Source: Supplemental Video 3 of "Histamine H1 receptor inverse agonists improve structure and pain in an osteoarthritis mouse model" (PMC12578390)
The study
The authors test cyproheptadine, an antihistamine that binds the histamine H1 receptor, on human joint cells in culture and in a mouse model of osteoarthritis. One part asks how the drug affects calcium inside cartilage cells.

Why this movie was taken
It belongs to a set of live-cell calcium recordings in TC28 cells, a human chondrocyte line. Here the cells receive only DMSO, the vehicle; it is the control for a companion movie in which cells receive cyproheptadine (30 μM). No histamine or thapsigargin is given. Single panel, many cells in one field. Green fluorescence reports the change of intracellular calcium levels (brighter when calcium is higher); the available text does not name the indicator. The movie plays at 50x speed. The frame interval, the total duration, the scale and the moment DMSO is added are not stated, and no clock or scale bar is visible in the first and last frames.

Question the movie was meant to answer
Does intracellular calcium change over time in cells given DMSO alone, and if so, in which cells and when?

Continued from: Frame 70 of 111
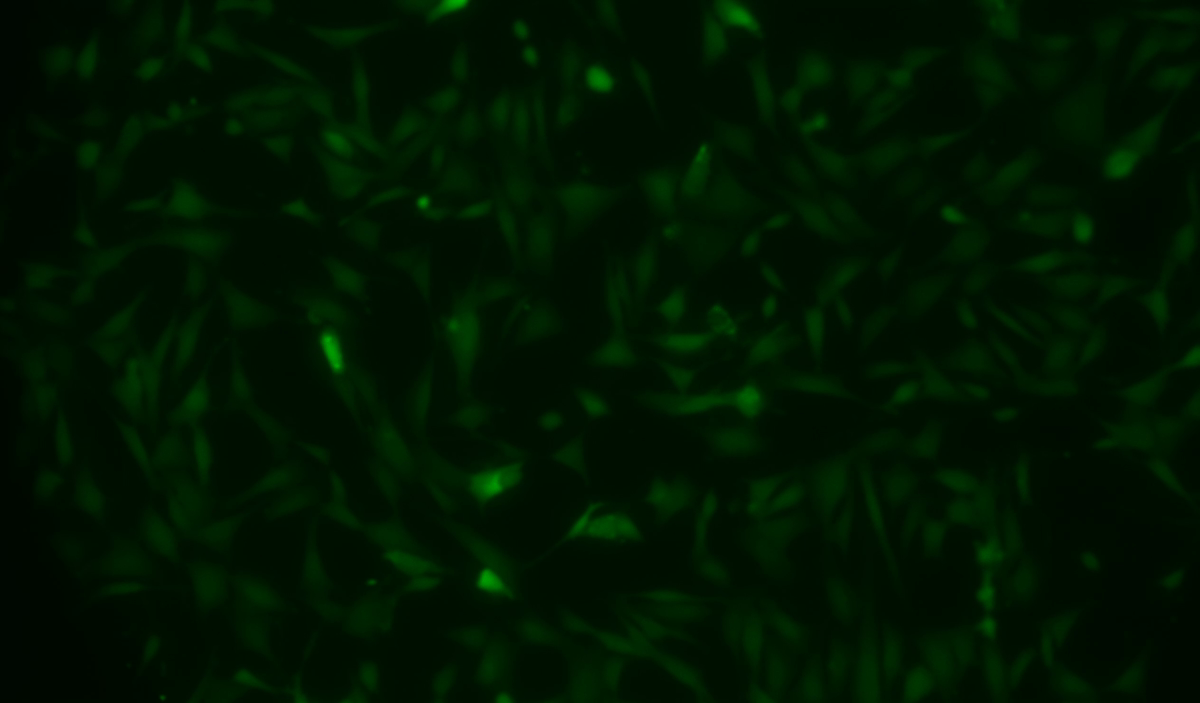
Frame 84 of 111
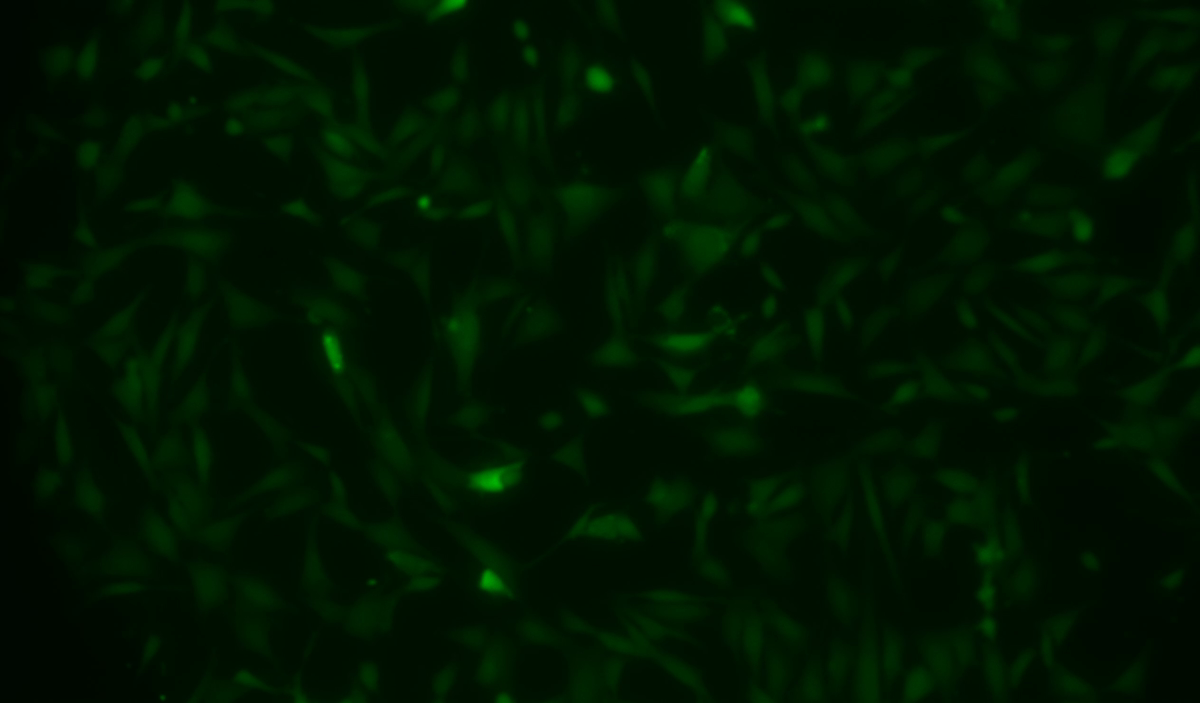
A large spread TC28 cell above centre, just below the tapered cell that fired earlier, produces one brief calcium transient. The rise begins along one flank at frame 77, fills the whole body by 78 to 79 and is already falling by 82 to 84. Its start at one side suggests local release that recruits the rest of the cell within about a frame, followed by pump clearance. The tapered cell next to it then brightens modestly at 81 to 82, a second firing. The same two cells fired in the opposite order at 47 to 54, so they may exchange a local signal such as ATP, though two coincidences are not proof.

The broad cell in the lower half stays high from 70 and climbs further to about 82, whereas its first episode ended within several frames. One cell can therefore give both brief and prolonged elevations; the second may need continued IP3 production or entry. This is not a regular oscillation.

The upper-edge cell that fired at 68 to 70 dips and then peaks again at 81 to 83. The elongated left cell dims partly, a small cell at right recovers, and the strip along the lower spread cell fades.

Only a hollow outline remains of the central triangular cell, while the spindle-shaped cell just below it keeps brightening. Slow signalling from the damaged neighbour could sustain that rise. Most cells stay quiet under vehicle.

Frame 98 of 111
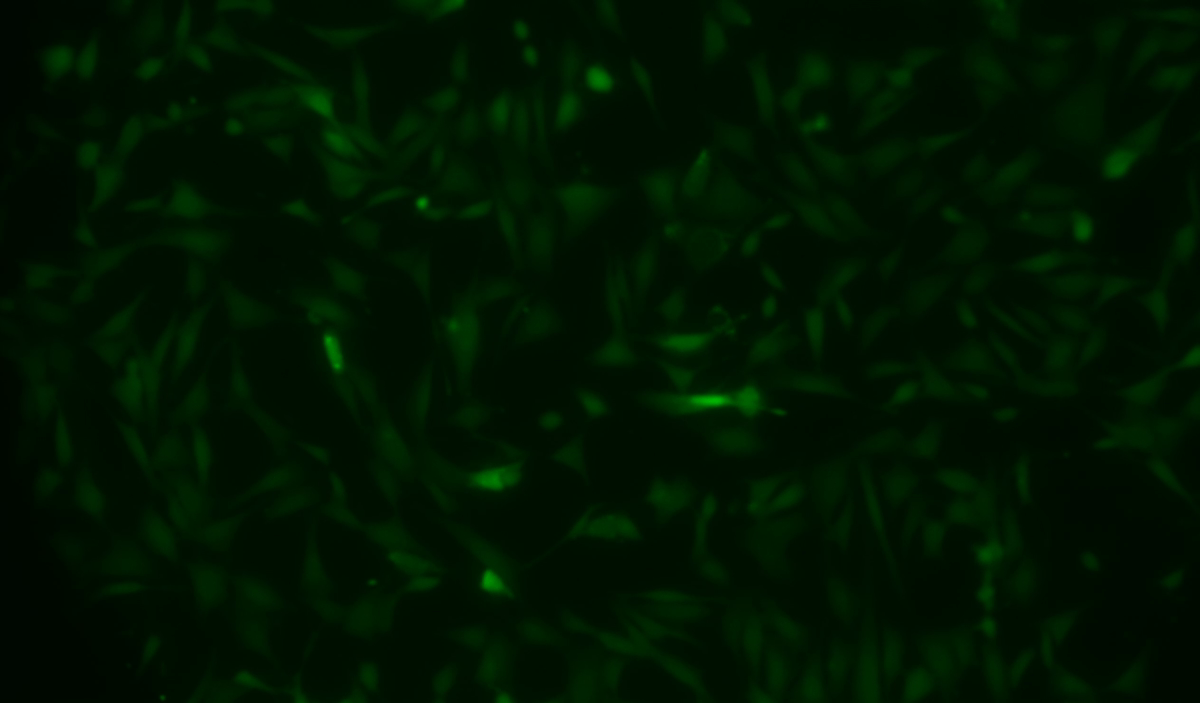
A calcium rise travels through a spindle-shaped TC28 cell right of centre. A short thin process on the far side of a compact cell brightens first, from frame 91, and is near its maximum by 95. The narrow stretch on the near side follows at 96, and the cell's middle is strongly bright by 97 to 98 while its far end is still dim. The compact cell in between brightens only slightly. The process is probably the spindle's other end, passing over or under that cell, so release seems to begin there and move along the cell at a fairly even pace. Calcium sensitising the next group of IP3 receptors would carry a rise this way. A signal passed from a separate small process to the spindle is also possible.

The large spread cell, which rose within about two frames, needs until roughly 88 to 92 to approach baseline, again fitting slow pumping. The broad lower cell declines gradually but stays raised, and the upper-edge cell recovers by about 91 to 95. An upper-left cell fires strongly by 95 to 96, after a weaker rise at 73 to 75, and a cell beside the brightest rounded one fires again at 91.

The outlines left at the central triangular cell do not rebrighten, consistent with damage. Activity under vehicle remains sporadic, with no collective response.

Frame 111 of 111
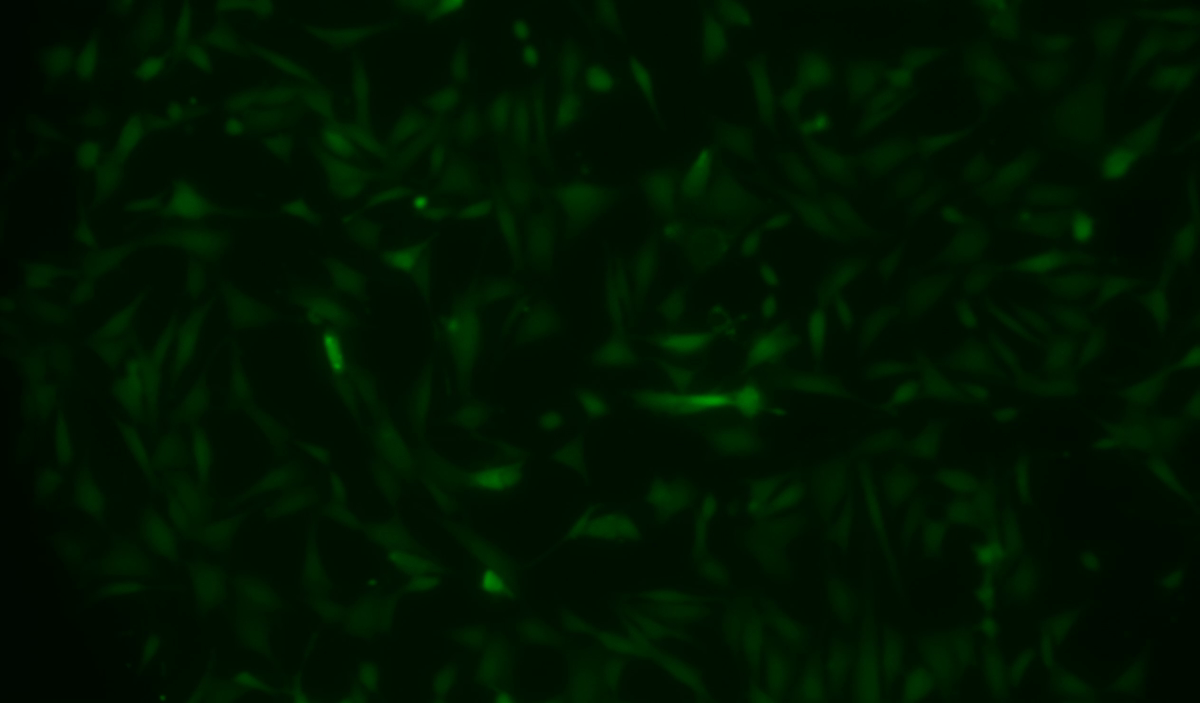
Calcium completes its passage along the spindle-shaped TC28 cell. The rise reaches the far end at about frame 99, roughly three frames after the stretch beside the compact cell, and the whole cell peaks around 101 to 102. By 111 all parts are fading together, though still above baseline. Each part rising a little after the one before supports release that starts locally and propagates, probably through IP3 receptors; a similar fall along the whole length fits pumping everywhere at once. Uneven entry remains possible.

A narrow cell near the upper edge brightens by 102, a cell beside the damaged remnant rises by 106 to 107, and a spread cell left of centre starts around 109 to 110. The tapered cell brightens modestly at 111, probably a third firing, and the upper-left spindle rises once more at 106. Meanwhile a compact cell near the upper edge and the upper-left responder recover, and the broad lower cell keeps declining.

Under vehicle, then, calcium does change, but in scattered cells at different times, often repeatedly, while most stay quiet. Spontaneous calcium activity is also reported in chondrocytes within human cartilage (PMC5719003). Cyproheptadine must be judged against this spontaneous baseline, not a flat one; the source of the calcium remains unresolved here.

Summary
TC28 cells keep cytosolic calcium low by pumping it into the endoplasmic reticulum and out of the cell; opening store or membrane channels raises it. Here most cells stay dim throughout, while scattered cells, somewhat under one in five, raise and clear calcium on separate schedules. This was already happening before about frame 12, when moving particles suggest that vehicle was added, and it continues afterwards. A spread cell rises at frames 3 to 5 and fades by 16. A lower pair starts together at 20 to 21, but the spindle-shaped partner declines smoothly from about 30 and fires again at 59 to 62, while the spread one stays high past 45. At least ten cells fire more than once, including the broad cell below that spindle (25 and 47 to 48) and another broad lower cell (60 and 70). The tapered cell jumps at 46 to 48, then shortens by about a quarter as it recovers. A large spread cell pulses at 77 to 79, and a spindle-shaped cell carries a rise along its length from about 91 to 99. Rises usually take one to three frames, while brief episodes lose half their height in about four to nine, fitting channel opening followed by slower pumping. The central triangular cell stays bright from about 11, peaks at 50, then shrinks and loses its diffuse signal by 70. Whether stores or entry supply the calcium is unresolved.

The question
Yes: calcium changes over time, but in scattered single cells rather than across the culture. Clear examples are the lower pair (20 to 21), the tapered cell (46 to 50), the broad lower cell (60 and 70), the large spread cell (77 to 84) and the spindle-shaped cell (91 to 111). Three separated cells rise together at 11 to 12, near the probable addition, but so small a cluster could be chance, and the typical cell never moves more than about 5% from its starting level. By contrast, in the companion recordings nearly every cell rises within a few frames of histamine, and the typical cell under cyproheptadine climbs slowly to about 40% above its start by around frame 31, then returns. Vehicle therefore does not reproduce either shared response. The movie answers which cells and when in frame numbers only: the frame interval is unstated, the addition time is inferred, and one field cannot tell a small vehicle effect from spontaneous activity.

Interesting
1. The central triangular cell begins rising before the probable addition, stays high for about 40 frames with further steps up, retracts its pointed end from about 48, and by 70 is a hollow, beaded outline. Calcium overload may have preceded membrane failure, or damage may have caused the rise. I am fairly confident of dye loss, but not of the cause. Adjacent cells rise at 55, slowly from 55 to 85, and at 106, so ATP leaking from it may matter. Propidium iodide with a calcium-insensitive dye, with and without calcium chelation or apyrase, would test this.

2. Some cells contract. The tapered cell pulls in its tail between 50 and 58, just after its transient, and the bright compact lower cell loses more than half of its bright area by 84 while its centre brightens. A right-edge cell rounds up between 30 and 50, and the elongated left cell narrows. Calcium-driven actomyosin contraction or early injury could explain this. Confidence in the shape change is good for the first two cells, low for its cause. A membrane marker plus myosin inhibition would help.

3. Two touching cells above centre fire in both orders: the tapered one at 47 and the spread one weakly at 51 to 54, then the spread one at 77 to 78 and the tapered one at 81. Local ATP or gap-junction signalling is possible; so is chance. Apyrase and a gap-junction blocker, with many such pairs scored, would decide.

4. Episodes last from a few frames to dozens, even within the broad lower cell. Brief ones may be store release and long ones supported by entry. The variation is clear; the mechanism is a guess. Removing external calcium or blocking Orai or IP3 receptors would separate these.

